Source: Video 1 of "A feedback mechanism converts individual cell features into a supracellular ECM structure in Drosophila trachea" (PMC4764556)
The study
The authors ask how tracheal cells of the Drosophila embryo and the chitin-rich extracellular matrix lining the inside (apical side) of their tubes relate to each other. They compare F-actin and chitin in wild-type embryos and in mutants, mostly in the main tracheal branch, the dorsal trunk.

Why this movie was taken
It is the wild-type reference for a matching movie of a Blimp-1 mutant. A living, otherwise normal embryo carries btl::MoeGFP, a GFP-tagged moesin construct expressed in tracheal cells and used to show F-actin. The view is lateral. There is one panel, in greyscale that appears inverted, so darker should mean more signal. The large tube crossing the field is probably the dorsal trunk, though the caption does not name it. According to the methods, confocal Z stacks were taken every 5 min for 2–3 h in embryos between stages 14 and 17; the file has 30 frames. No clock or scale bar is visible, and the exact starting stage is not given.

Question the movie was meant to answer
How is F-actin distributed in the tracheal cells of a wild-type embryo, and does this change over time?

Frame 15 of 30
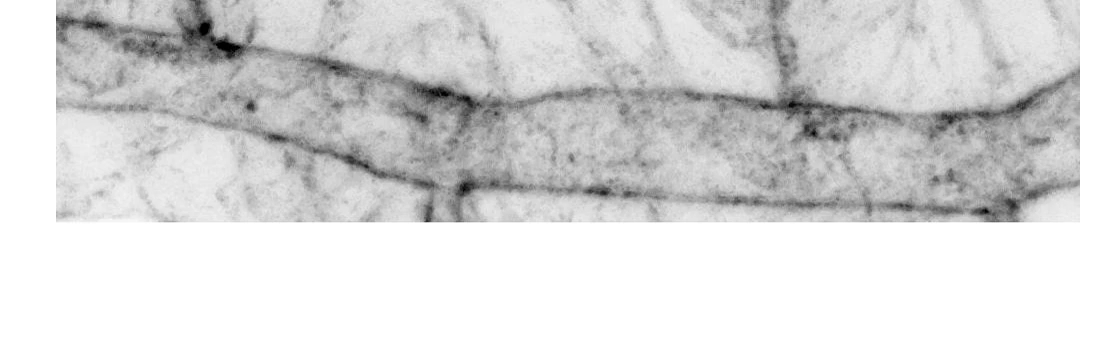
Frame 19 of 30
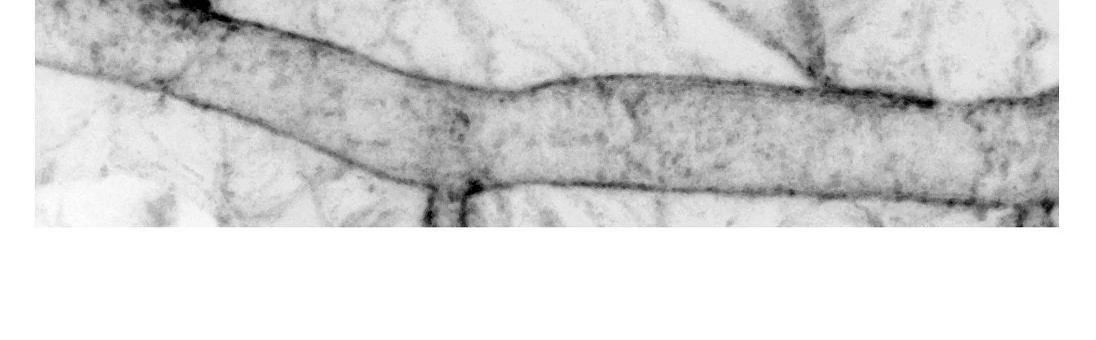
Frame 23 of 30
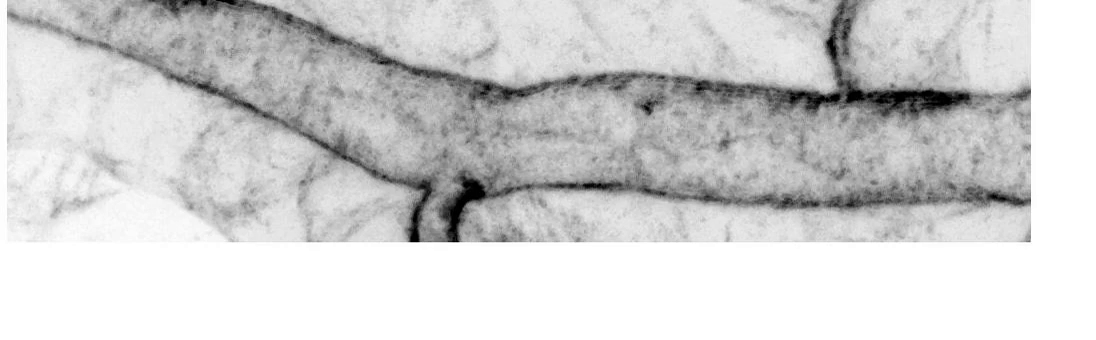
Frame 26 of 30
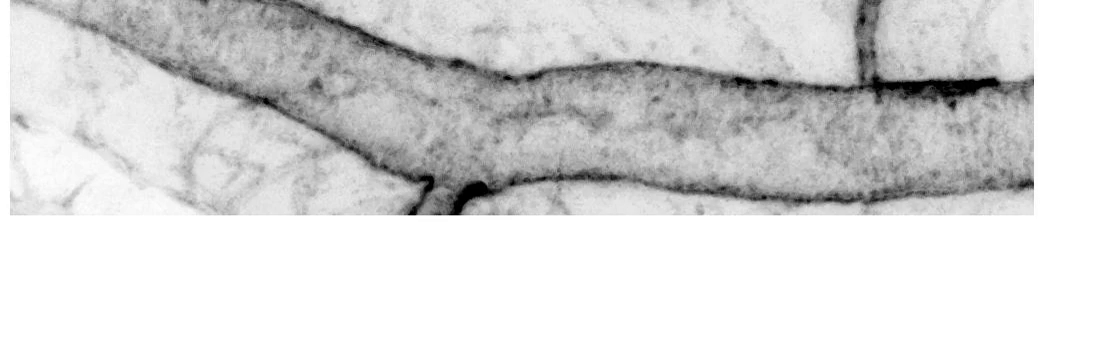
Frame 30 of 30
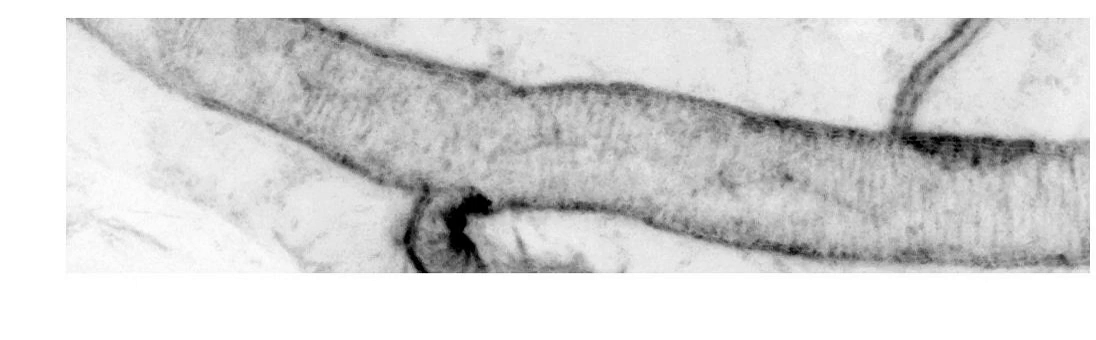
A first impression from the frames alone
Circumferential actin order becomes visible region by region rather than along the whole trunk at once. Seen: faint cross-striations appear at the right end in frame 24 and are clearer in frames 25-27. They then show beside the upper margin near the notch, and by frames 29-30 on the left portion, while intermediate frames keep speckled wall next to striated wall. Known: late tracheal cells form circumferential apical actin bundles that match taenidia. Inference: ordering may spread from cell to cell or through a shared apical matrix, or each cell may follow its own clock. A moving boundary would bear directly on how cells and matrix align each other. Focus and tube tilt are strong rivals, because the left portion slopes and the last frame follows a shift.

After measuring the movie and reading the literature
Actin hoops seen unevenly in one airway
In one living fly embryo, the hoop-like actin stripes of the main airway became detectable at one end of the imaged stretch several frames (nominally 20-30 minutes) before most of the rest, but a second embryo looked closer to simultaneous, so uneven timing is not shown to be general and a focus effect is not excluded.

Late in embryonic life, cells of the fly's main airway gather actin into hoops beneath their inner surface, and chitin ridges later form above them. The first reader saw hoops appear in one region before others.

Two limits come first. Matched-focus slices and cell outlines are not in the files, so focus and per-cell timing cannot be tested. And the only comparable repeat, one wild-type embryo with another actin probe, did not show the same order.

The pattern is present in Video 1. I unrolled the facing wall and scored stripes across the tube. In frames 20-23 the 95th percentile was 0.79. The right-end tiles pass this in 14 of 14 tile-frames from frame 24 on. Of nine other tiles, none pass in frames 24 or 26, two in 25 and 27, three in 28, four in 29 and seven in 30. Some evidence is weaker: the right end already grazes threshold in frames 22-23, several tiles flicker above and below it, and the notch stripes seen by eye in frames 27-29 pass firmly only in frame 30.

Speckle alone does not hide stripes elsewhere: equally strong stripes added to frames 24-27 were recovered in 31 of 32 subthreshold tiles. That test was made on finished projections, so it does not exclude optical blur. Texture at the right end sharpens as its stripes appear, and frame 30, where nearly everything rises, follows a large shift. Focus therefore remains a serious rival.

A moving boundary is poorly supported. The middle stretch still misses threshold after the far left passes. In Video 3, four of six regions rise in frame 18 and six of six in frame 19, close to simultaneous and with no right-first order, although that score was not calibrated. In the Blimp-1 mutant, which fails to form hoops, 0 of 19 tiles pass. The kkv movie is too contorted to compare.

The source paper says fusion-cell rings come first and weaker rings follow along the trunk, and draws the latter all along the tube. The nearest paper opened, PMC10808230, shows clusters aligning over about 40 minutes with high variation between samples; I found no map of onset along one tube there.

What is seen: uneven onset of visible hoops in one of two wild-type embryos. What is inferred: local timing differences (45%), against focus or tilt (35%), a travelling boundary (10%) or a regional gradient (10%). It is a modest spatial detail of a known process, and not shown to be general.

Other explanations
1. Focus or tilt makes a common process visible earlier where the wall lies well: about 35%. For: the left part slopes; f30 follows a large shift and lifts 9 of 11 tiles above threshold; right-end texture rises with its stripes; Video 3 is nearly synchronous. Against: injection recovered 31 of 32 tiles, but it was done in the finished projection with ideal straight 10 px stripes, so it tests masking by speckle, not optical blur.
2. A travelling boundary from the right: about 10%. For: position correlates with score in f24-29. Against: the middle lags behind the far left in f30; no such direction in Video 3.
3. A regional or segment-level maturation gradient along the body: about 10%. Not testable with roughly one and a half segments in view; Video 3 gives it no support.
4. Noise: unlikely for the right end (14 of 14 tile-frames above the 95th percentile); not excluded for isolated tiles such as 0 in f25.

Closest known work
Nearest opened: PMC10808230 (Nat Commun 2024; results and keyword passages). Same: live wild-type dorsal trunk, random actin clusters align and merge into circumferential cables over about 40 min, with high variation before alignment. Differs: one curve per sample; no map of onset along one tube in the passages I read. What is left as new is only a spatial detail: unequal onset of visibility along one tube in one embryo.
PMC4764556 (source, opened): fusion rings first, other rings shortly after; kkv rings form and collapse. Differs: no region-by-region onset.
PMC6522504 (keyword passages opened): btl>moeGFP bundles counted at fixed ages in wild type and mutants; no onset sequence in those passages.
PMC4507253 (attempted from memory; not in the open collection): unchecked.
PMC10564452, PMC4305360: search abstracts only.

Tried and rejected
Windowed Fourier score: too noisy, replaced by elongated oriented filters. Upper and lower strips scored separately: the right end is early in both, but small areas are noisy before onset (upper right end 1.17 in f20, 1.16 in f22). Apparent stripe period differs by region in f30 (about 8 px left, 12-14 px notch and right), possibly from tilt, so a period band was used. Front speed not fitted, since order is not monotone. Video 3 scored in two period bands: no stable direction in either, with isolated early values at 7-10 px (left 0.71 and 330-440 0.88 in f16, falling to -0.22 and 0.61 in f17); no noise threshold or injection control was made for Video 3. Blimp-1 boxes were hand-placed on nearly horizontal wall and not unrolled.

